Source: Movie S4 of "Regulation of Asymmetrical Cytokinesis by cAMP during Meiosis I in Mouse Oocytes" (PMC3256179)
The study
The authors raise cAMP in isolated mouse oocytes (ICR strain, cumulus cells removed) with dbcAMP (a cAMP analog), IBMX (a phosphodiesterase inhibitor) or forskolin, and examine chromosome position and cell division in meiosis I.

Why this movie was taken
It is one of several live recordings of single oocytes made to follow chromosomes and cleavage in meiosis I. It goes with an experiment in which oocytes were cultured for 90 min, and those whose germinal vesicle had broken down were moved to control (DMSO) medium, 0.6 mM dbcAMP or 1.0 mM IBMX. The caption does not say which treatment this oocyte had; it is probably one of the two drugs. Differential interference contrast (grey) is overlaid with Hoechst 33342, which stains DNA (red). Single panel, 20x objective, one frame every 15 min for about 18 h; printed clock in hours:minutes:seconds from the start of imaging. No scale bar.

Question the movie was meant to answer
Where are the chromosomes over time, does the oocyte form a cleavage furrow, and if so where, and what becomes of it?

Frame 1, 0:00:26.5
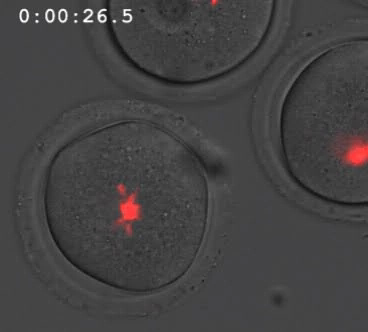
This is a fully grown mouse oocyte inside its zona pellucida, the glycoprotein coat around it. In the ovary, high cAMP keeps protein kinase A active and CDK1 low, holding the oocyte in prophase I. When cAMP falls, CDK1 rises, the germinal vesicle (nucleus) breaks down and the chromosomes condense. From other work, an acentrosomal spindle then assembles near the cell centre and actin carries it to the cortex. There, chromatin signals through Ran-GTP to polarise the cortex, so that anaphase and an off-centre furrow cut off a tiny first polar body. The experiment raises cAMP after the nucleus has already broken down, asking whether chromosome positioning and the site of division still depend on it.

The fully visible oocyte has resumed meiosis but not divided: no nuclear outline remains, and no furrow or polar body is visible. Its Hoechst-stained chromosomes form a condensed cluster almost exactly at the cell centre, with several pieces projecting from it. That fits early prometaphase, with bivalents gathering on a forming spindle, though the spindle itself is unlabelled. The slightly angular cell outline shows no consistent polarity yet. A neighbour also holds a compact chromosome mass, blurred by lying out of focus.

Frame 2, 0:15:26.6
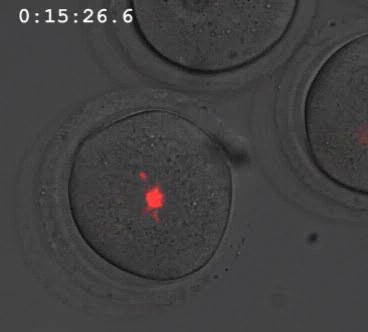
The oocyte is still in what looks like prometaphase, and its chromosomes have stayed at the cell centre. All the cells have shifted together, but relative to its own cortex the main Hoechst mass has not moved measurably. Fifteen minutes is short for meiosis I, which in mouse oocytes takes several hours after nuclear breakdown, so this says nothing yet about whether migration is blocked.

The mass itself looks slightly tighter: the projection on one side has shortened, while a small piece beyond it now stands apart and fainter strands still trail from the opposite side. Bivalents are probably being drawn together on a forming spindle, with a few not yet gathered in. A change of focal plane could produce part of this, since the neighbour's chromosomes also dimmed sharply. The cortex keeps its angular outline with no furrow, as expected before anaphase.

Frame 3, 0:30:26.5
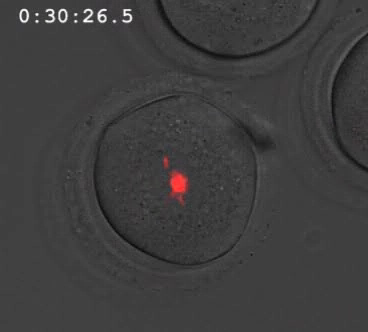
The oocyte is still in apparent prometaphase, gathering its chromosomes without moving them toward the cortex. The whole cell has drifted, but measured against its own outline the main Hoechst mass remains central. That mass looks slightly smoother, and the strands trailing from one side are a little shorter, so those bivalents are probably being pulled in by spindle microtubules, although a small focus change could also shorten them.

The separate piece on the opposite side has kept its distance, which argues against a passing focus effect; it is probably an outlying chromosome or small group, though Hoechst alone cannot say which. If the oocyte is a typical 75–80 µm across, the piece lies roughly 12 µm from the centre of the mass. It could be a bivalent near a spindle pole that has not yet congressed, with piece and strands marking the two ends of a spindle axis, but the spindle is unlabelled. The cortex remains unfurrowed, and half an hour is still too short to judge migration.

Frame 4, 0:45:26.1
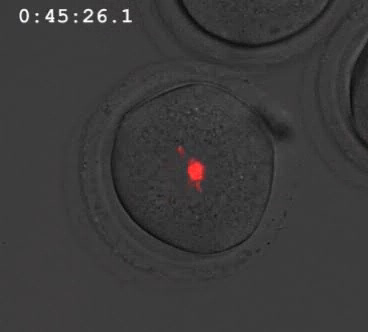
The oocyte remains in apparent prometaphase, with its chromosomes still at the cell centre. The cell has drifted again, but within its own outline the main Hoechst mass has moved no more than a micrometre or two, within measurement error, and the cortex shows no furrow.

The outlying chromosome piece has not joined the mass. It stays about 12 µm away but looks shorter and fainter, and it has swung slightly about the mass while the cell itself has not rotated. It is probably turning or tilting out of focus, perhaps held by microtubules near one spindle pole, rather than congressing. On the opposite side one strand has faded and the other persists at about the same length, so the earlier suggestion that these strands are being pulled in gains little support.

The cytoplasm around the mass looks less granular than that farther out, which could be a spindle region excluding organelles, but DIC alone cannot confirm it.

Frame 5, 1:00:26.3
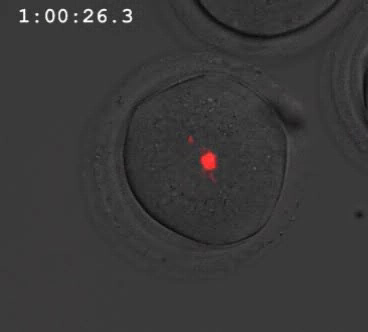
The oocyte is still in apparent prometaphase, with its chromosomes at the cell centre. The cell has drifted again, but the main Hoechst mass keeps the same small offset from the middle of its outline, so there is no sign of migration. No furrow has formed.

The outlying chromosome piece has dimmed and shrunk further without approaching the mass, and faint Hoechst signal still lies between them. This continues to argue against congression. The strand on the opposite side has narrowed to a thin taper lying more nearly in line with the piece, which is consistent with both being held along one spindle axis.

Granules now sit mainly in patches away from the chromosomes, leaving smoother cytoplasm around them. That modestly strengthens the idea of a spindle region excluding organelles, though part of the cortex has also faded, so a focus shift may contribute. After at least 2.5 h in culture, migration would often not yet be expected even in control oocytes.

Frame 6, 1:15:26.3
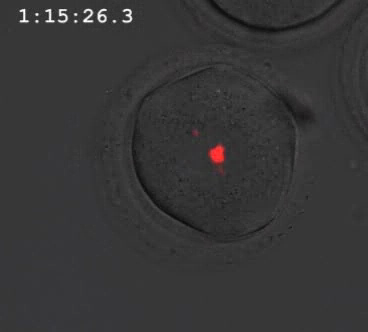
The oocyte still appears to be in prometaphase, and its chromosomes remain at the cell centre. Its outline has drifted again, but the main Hoechst mass keeps nearly the same position within it, so migration has not begun. The cortex has no furrow.

The mass has gone from rounded to lobed, with a notch in one side. Bivalents are probably still shifting or turning within it rather than holding a flat metaphase plate, although the viewing angle could hide a plate. The outlying piece is fainter again and, if anything, a micrometre farther from the mass, so it is not congressing. The opposite strand has also faded and shortened slightly, and it now lies clearly off the line through piece and mass. That weakens my earlier idea that both mark one spindle axis.

The granule patches look more evenly spread, while cytoplasm around the chromosomes stays smoother. A spindle region excluding organelles remains plausible, but focus may have changed too.

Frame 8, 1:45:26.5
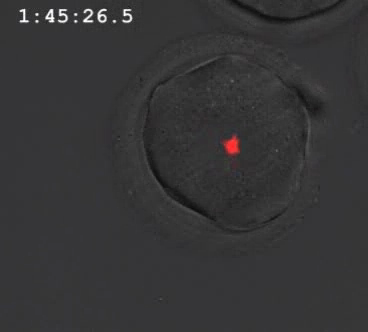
The oocyte still looks to be in prometaphase, with its chromosomes near the cell centre and no furrow. The main Hoechst mass may have shifted about 2 µm relative to the cell outline, but that is about the measurement error and not yet migration. At least 3¼ h after culture began, this still cannot show a block.

The mass now has short points along its edge instead of a rounded lobe, so bivalents are probably still turning or being pulled by microtubules rather than settling into a plate. The outlying piece dimmed while drawing out to about 15 µm, then vanished, and the opposite strand is reduced to a faint detached patch. The Hoechst signal as a whole has been falling, with the main mass losing over a third of its visible area since 0:30, so both have probably faded from view as focus changed, and a tilting spindle need not be invoked. Late, rapid congression of the piece cannot be excluded, because one new point faces its former position.

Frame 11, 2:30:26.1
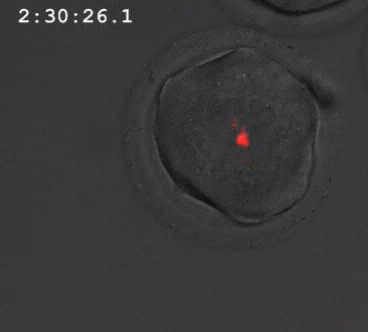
The oocyte is still in apparent prometaphase, with its chromosomes near the centre and keeping the same offset from the middle of the outline, so migration has not begun at least 4 h after culture began.

One Hoechst-positive piece has left the main mass. It began as a point on the edge, stretched into an arm, separated, and is now fainter and elongated, about 8 µm from the mass centre, up from about 5 µm. Microtubules are probably drawing a bivalent toward a pole, which would mean attachments are still unstable, though a tilting spindle could give the same appearance. Anaphase is unlikely: the movement is slow and involves one small piece while the mass stays together. The piece left on the side where the earlier outlier disappeared, so it may be the same material. The faint opposite patch persists weakly.

A shallow dip now shows in one side of the cortex. It is broad and unmatched opposite, so I do not read it as a cleavage furrow.

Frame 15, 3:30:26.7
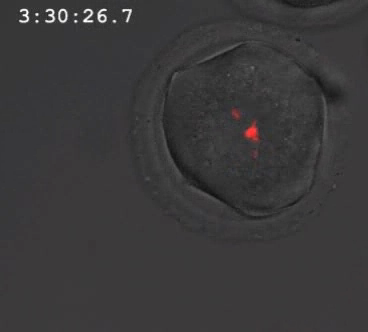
The oocyte is still in apparent prometaphase with its chromosomes near the cell centre. The main Hoechst mass shifted only 1–2 µm within the outline, about measurement error, so migration has not begun at least 5 h into culture; that still cannot show a block.

The detached piece drew away from about 8.5 to 11 µm by 3:00, at roughly 0.1 µm/min, and then stayed near 11–12 µm. That is far slower than anaphase movement, and the main mass stays together. The faint opposite patch lies about 10 µm out, and both have brightened lately, as if coming back into focus. A bivalent drawn poleward until it reaches the end of the spindle would fit, as would a tilting spindle. Piece and patch now flank the mass, though not in a straight line, within a smoother cytoplasmic zone, so they may lie near opposite poles. A clearer arm also projects from the mass, arguing against a settled plate.

The cortical dip has become shallower, supporting the view that it was not a furrow.

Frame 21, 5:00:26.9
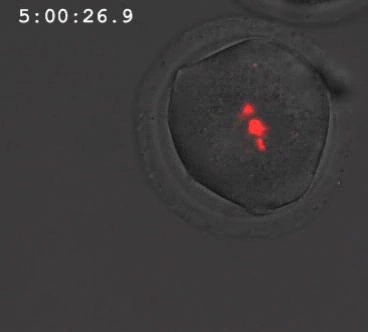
The oocyte still appears to be in prometaphase, but its outlying chromosomes have stopped receding. After about 4:00 the detached piece moves back from about 12 to 9 µm, at roughly 0.05 µm/min, and swings around until piece, mass and opposite patch lie almost in line. Probably the spindle is reorganising or turning, with the outliers held near its two ends; its tilt could also shorten the apparent distances. The mass has become a compact block and stays whole between them, so this is unaligned chromosomes, not anaphase.

All the Hoechst signals brightened abruptly between 3:45 and 4:00, too suddenly for a change in DNA, so focus or exposure is likely. The outliers now show two parts at times, and my single-bivalent reading was too simple: each may hold several chromosomes.

The mass stays within about 2 µm of its earlier position in the cell. At least 6½ h into culture, that begins to suggest delayed migration, without proving a block. The cortical dip has flattened and no furrow has formed.

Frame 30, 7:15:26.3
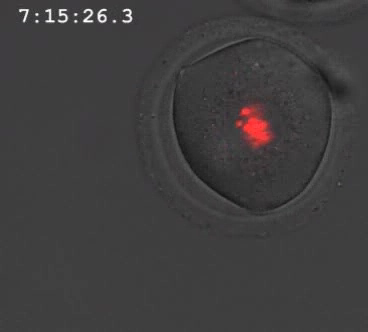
The oocyte is now bringing outlying chromosomes back into its central mass, which suggests that late congression is under way. The group on one side splits: most of it joins the mass by 5:30, while a small piece stays about 11–12 µm out until 6:00, then rejoins within half an hour. Microtubule motors and attachment correction probably drive this. The piece swings off the earlier line before rejoining, weakening my 5:00 picture of outliers held at opposite spindle ends.

Congression is incomplete: the opposite group stays out although its gap to the mass narrows, and another small piece stands beside the mass at 7:15. The mass has become broader and irregular, but shows no two separating sets, so I cannot call anaphase.

The Hoechst signal as a whole lies within about 3 µm of the cell centre at least 8¾ h into culture. In other mouse oocytes the spindle reaches the cortex 4–7 h after nuclear breakdown (PMC6168559), and the normally dividing oocyte from this study (Movie S1) is already about 13 µm off centre at this clock time, though still well short of the cortex. The case for impaired migration is therefore stronger. One flattened side of the cortex has rounded out, but corners remain, and there is no furrow.

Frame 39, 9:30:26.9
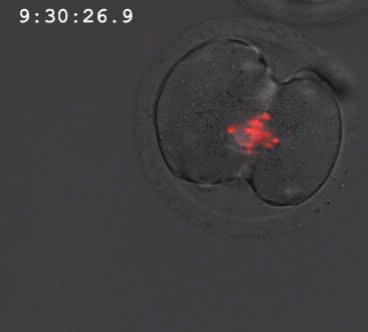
The oocyte has entered cytokinesis without moving its chromosomes to the cortex, so its furrow cuts across the cell near the middle. The last outliers joined the mass by about 8:00, and the chromosomes then held a bar-like arrangement, probably a metaphase I plate seen edge-on near the cell centre. Between 9:00 and 9:15 the oocyte changes shape at once: its corners smooth away and it lengthens from about 78 to 85 µm along an axis nearly perpendicular to the plate, which itself turns slightly and thins. The cortex is probably stiffening along the spindle axis as CDK1 falls. By 9:30 the cortex has ingressed from both sides, roughly in the plane of that plate, making two large lobes of only moderately unequal size. In other oocytes a centrally placed anaphase spindle gives just such a two-sided, near-symmetrical furrow (PMC6168559), probably by directing RhoA and actomyosin to the cortex around it.

APC/C activation and cohesin cleavage have probably triggered anaphase, because the chromosomes spread along the spindle axis from about 11 µm at 9:15 to 25 µm at 9:30. Leading pieces reach into both lobes, but most chromatin is still a ragged cluster astride the furrow plane, so segregation is incomplete and untidy. Chromatin in the furrow's path could obstruct closure, and the cleavage is not yet complete.

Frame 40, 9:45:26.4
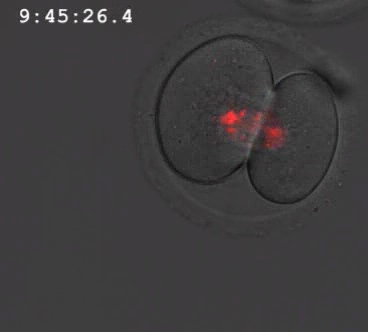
The oocyte is completing anaphase I while dividing across its middle, so each large lobe now holds a main chromosome mass. The ragged cluster astride the furrow has parted into two masses roughly 20 µm apart, on opposite sides of the division plane. The chromosomes already spanned about 25 µm along the spindle axis at 9:30 and now span 30–33 µm, so the leading ones separated mostly before 9:30 and the bulk has since caught up with them. That is much faster than the earlier drift of outliers and fits cohesin loss followed by spindle-driven separation.

Segregation looks untidy: fainter pieces trail behind the mass in the larger lobe, and some signal lies against the new boundary, probably lagging chromosomes, although focus blurs this.

The furrow has deepened, and a continuous boundary now joins its two notches, so chromatin has not visibly stopped ingression. Actomyosin contraction probably drew the membranes together. Both lobes have rounded and smoothed, the smaller still much larger than a polar body. Complete abscission cannot be judged, and the furrow could still regress.

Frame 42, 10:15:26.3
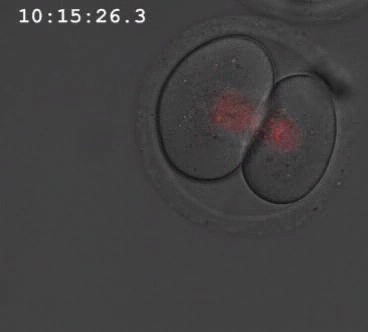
The oocyte has kept its near-equal division for half an hour, and its rapid anaphase movement has ended. The two Hoechst masses remain on opposite sides of the boundary, roughly 20–23 µm apart, so they have separated by at most a few micrometres more since 9:45. The furrow has not regressed: both notches persist, and the boundary still runs between them, with a stronger dark edge along the smaller cell. That fits two apposed membranes, probably with a midbody bridge between them, but abscission remains unproven.

Both masses turned from bright, distinct pieces into broad, dim patches by 10:00, and only the one in the smaller cell has partly sharpened since. Such a sudden, shared change probably means the chromosome sets left the focal plane, perhaps as the spindle tilted. Decondensation into nuclei is possible but less likely, because oocytes normally reactivate CDK1 and enter meiosis II without an interphase. The patches blur right up to the boundary, so lagging chromosomes can be neither confirmed nor excluded.

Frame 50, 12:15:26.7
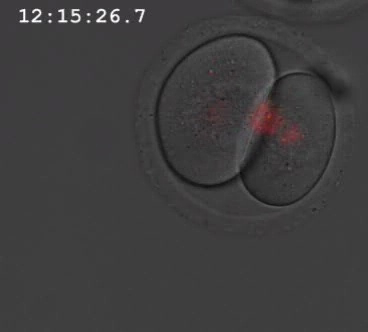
The pair has kept its near-equal division, but its chromosomes have regrouped at the boundary. The larger cell's broad patch fades between 10:30 and 11:15 while Hoechst signal builds against the dividing membranes; by 12:00 that signal is a compact, bright mass, and a smaller piece is separating from it, clear by 12:15 about 14 µm away inside the smaller cell. Only a faint patch remains in the larger cell.

One reading is that chromosomes have moved back toward the division plane, perhaps on a remodelling midzone or a new meiosis II spindle. Alternatively, lagging chromosomes there have come into focus as the larger cell's set left it; the total signal falls to a low at 11:15 and then jumps, which favours some change of focus. The boundary is probably tilted, so I cannot tell which cell owns the mass or whether it straddles the plane.

The return of compact chromatin, with no visible nuclear outline, favours defocus over decondensation at 10:15. Both notches persist, so the furrow has not regressed, though an open bridge remains possible.

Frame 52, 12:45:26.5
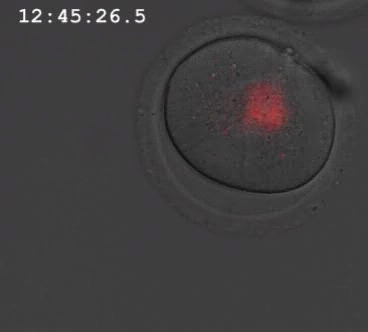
The oocyte has undone its division: the furrow regressed completely within 15 minutes, and the two lobes became one cell by 12:30. The boundary and both notches vanished, leaving an ovoid outline that is somewhat rounder by 12:45. Abscission therefore probably never finished, and a cytoplasmic bridge let the membranes draw back once RhoA-driven contraction or midzone anchoring failed. The two compartments were most likely lobes of one cell throughout, although fusion of two separated cells cannot be excluded. The chromatin seen at the boundary may have hindered closure, but its position alone does not prove that.

The chromosomes now share one cytoplasm. The mass and its neighbouring piece merged into a ragged cluster by 12:30, with strands toward the former larger lobe, then a broad mass roughly 20 µm across, still well away from the cortex. A common spindle may be gathering both sets, which would leave the oocyte with all its chromosomes and no polar body. The diffuse edges may reflect defocus, and no nuclear outline is visible.

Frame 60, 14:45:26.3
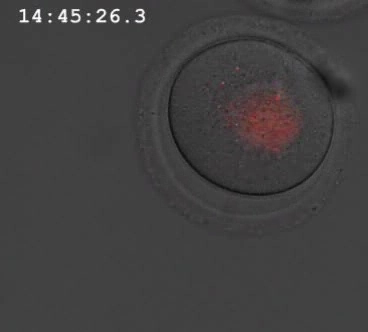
The oocyte has stayed a single cell for two hours after its furrow collapsed, with no second furrow and no polar body. Its outline relaxes from ovoid towards round, and the small irregularity in the cortex near the dark wedge, possibly a remnant of the failed furrow, smooths away. Cortical tension has probably evened out again.

The chromosomes stay in one common mass, which tightens slightly by about 13:30, then broadens and dims, most clearly between 14:00 and 14:30, reaching roughly 30 µm across. Fine granules and small Hoechst specks elsewhere stay sharp, so the focal plane has not shifted much; the mass has probably moved or turned in depth, or its chromosomes have spread on a disorganised spindle. Decondensation into a nucleus is possible, but no nuclear outline appears. The mass has shifted about 5 µm within the cell and its edge remains some 15 µm from the nearest visible cortex, though an approach to the cortex above or below would be hidden.

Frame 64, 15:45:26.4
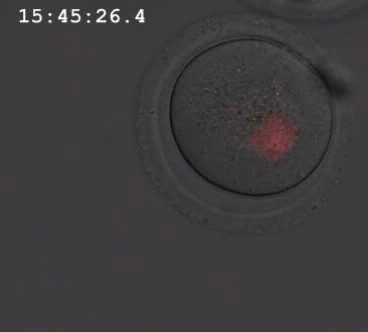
The oocyte is gathering its shared chromosome mass into a smaller cluster, still within one undivided cell. The Hoechst-stained mass shrinks from about 30 to 20 µm across, gradually from 15:00 and most sharply between 15:30 and 15:45. It withdraws mainly from the cell-centre side, leaving faint signal among granules there. Spindle microtubules and motors are probably drawing the chromosomes together, though a change in depth could also sharpen the mass. Re-compaction without a nuclear outline makes decondensation at 14:45 less likely, but no metaphase plate is resolved.

The mass now lies roughly 15 µm from the middle of the cell, up from about 9 µm. Its outer edge advanced only a few micrometres and remains about 13 µm from the nearest visible cortex, so one-sided contraction explains part of the shift. Late, slow migration is possible but unproven. The cortex stays smooth, with no new furrow or polar body. The small Hoechst specks fade while their granules stay in place, so they are probably stained granules rather than stray chromosomes.

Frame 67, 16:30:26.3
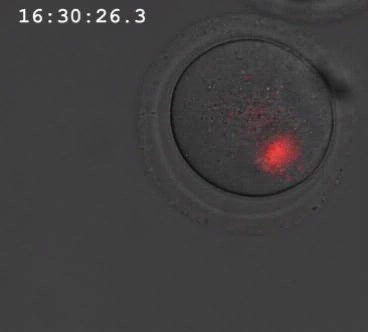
The oocyte now appears to be moving its whole chromosome mass toward the cortex, still as one undivided cell. The mass travels outward by about 6 µm between 15:45 and 16:15, roughly 0.2 µm/min, then slows and slides partly sideways along the cortex by 16:30. Its inner and outer edges have both advanced, so the one-sided contraction I invoked at 15:45 no longer explains the shift, and late migration becomes likelier. Its main edge now lies about 7 µm from the nearest visible cortex. Actin-driven transport of a spindle is a plausible engine, as in normal meiosis I, but neither is labelled.

The mass also tightens into a brighter, elongated core lying roughly parallel to that cortex. Chromosomes are probably packing together, perhaps into a plate, though better focus would brighten them too. Two small Hoechst spots appear between mass and cortex, and a faint patch remains at the cell centre; stray chromosomes or stained granules could produce either. The nearby cortex shows no bulge or furrow.

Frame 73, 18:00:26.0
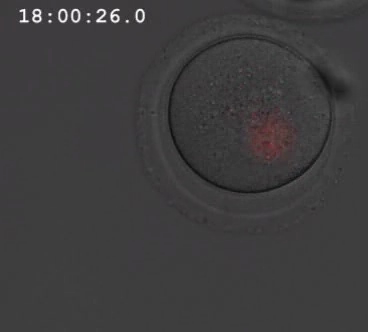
The oocyte ends the recording as one undivided cell, and its late chromosome movement toward the cortex does not last. The mass edges outward until about 17:00, to roughly 24 µm from the cell centre, then withdraws steadily to about 15 µm by 18:00, at 0.1–0.2 µm/min. My 16:30 migration was therefore not stable: the mass probably never anchored at the cortex, although drift of a tilted spindle in depth could also give this path.

The Hoechst signal drops sharply between 17:00 and 17:15, then keeps dimming as the bright core becomes an even, rounded patch about 23 µm across. Defocus is likely, since an earlier broad mass re-compacted. Decondensation is possible, but no nuclear outline or nucleolus shows.

The cortex stays smooth, with no second furrow or polar body. Overall, division began near mid-cell around central chromosomes and then failed, leaving them in one cytoplasm. That fits disturbed spindle positioning, but without the treatment or a control this movie cannot assign it to cAMP.

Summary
An oocyte normally divides unequally by carrying its meiosis I spindle to the cortex before anaphase. There, chromatin polarises the cortex and the furrow cuts off a tiny first polar body. This oocyte began after nuclear breakdown with condensed chromosomes at its centre (0:00). For about eight hours outlying pieces drifted, receded and rejoined the main mass, probably as microtubule attachments formed and were corrected, without net migration. A bar-like, plate-like arrangement from 8:00 to 9:15 was still near the centre. By 9:15 the oocyte had smoothed its corners and lengthened nearly perpendicular to the plate. By 9:30 a furrow crossed near mid-cell with chromosomes already spread about 25 µm along the spindle axis, and by 9:45 two masses lay about 20 µm apart, consistent with anaphase I. Two large lobes persisted until 12:15, when chromatin lay at their boundary. By 12:30 the furrow had regressed and all visible chromosomes shared one cytoplasm. The common mass later moved outward until about 17:00, then withdrew. Spindle, actin and CDK1 activity were not labelled.

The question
The movie answers this clearly for furrow formation, site and fate, and partly for chromosome position. The chromosomes stayed within about 5 µm of the centre until division, whereas in the normally dividing oocyte of the same study (Movie S1) they were about 13 µm off centre by 7:15 and about 23 µm by 12:15, before a small polar body formed. Here a furrow formed near mid-cell by 9:30, giving two moderately unequal lobes, each far larger than a polar body. It lasted until 12:15 and was gone by 12:30, leaving one undivided cell through 18:00. Other work also finds near-symmetrical cleavage when anaphase is completed at the oocyte centre (PMC6168559). Chromosome ownership during cleavage remains uncertain because focus changed and the boundary was probably tilted. Movement above or below the plane would be hidden. One oocyte of unknown treatment, set beside one normal oocyte, cannot show that cAMP caused this.

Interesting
1. The lobes persisted for nearly three hours, then merged within one frame interval. In Movie S2 a similar mid-cell division lasted to the end, with a chromosome set in each lobe clear of the boundary; here chromatin gathered at it. A cytoplasmic bridge probably stayed open and its midbody anchoring failed, perhaps because chromatin obstructed it. Regression is certain; the mechanism is speculative. Membrane, anillin and midbody reporters, with photobleaching across the boundary, would test continuity.

2. Outlying chromosomes rejoined late (5:30–8:00), shortly before anaphase. This may not be a defect: in Movie S1 the chromosomes also lay in scattered pieces until about 6:30, and that oocyte divided hours later than this one. The oocyte may simply correct attachments slowly, so the abnormal feature is better placed in spindle position than in gathering. I am moderately confident of late gathering, less so of its cause, because focus changed. Confocal imaging of histone, kinetochores and microtubules would test it, as would Mad2 imaging and timed checkpoint inhibition with reversine.

3. After regression, the shared chromosomes moved off-centre, turned back after 17:00 and became a dim, rounded patch. Two other oocytes whose furrows regressed (Movies S3 and S5) also ended with broad, dim Hoechst patches, so this may be more than chance defocus. Transport may have restarted without cortical anchoring, or CDK1 may have fallen and let a nucleus start forming. The in-plane path is fairly clear, but both explanations are weak because defocus could mimic decondensation. Three-dimensional imaging with spindle, F-actin, lamin and CDK1-activity reporters would separate them.

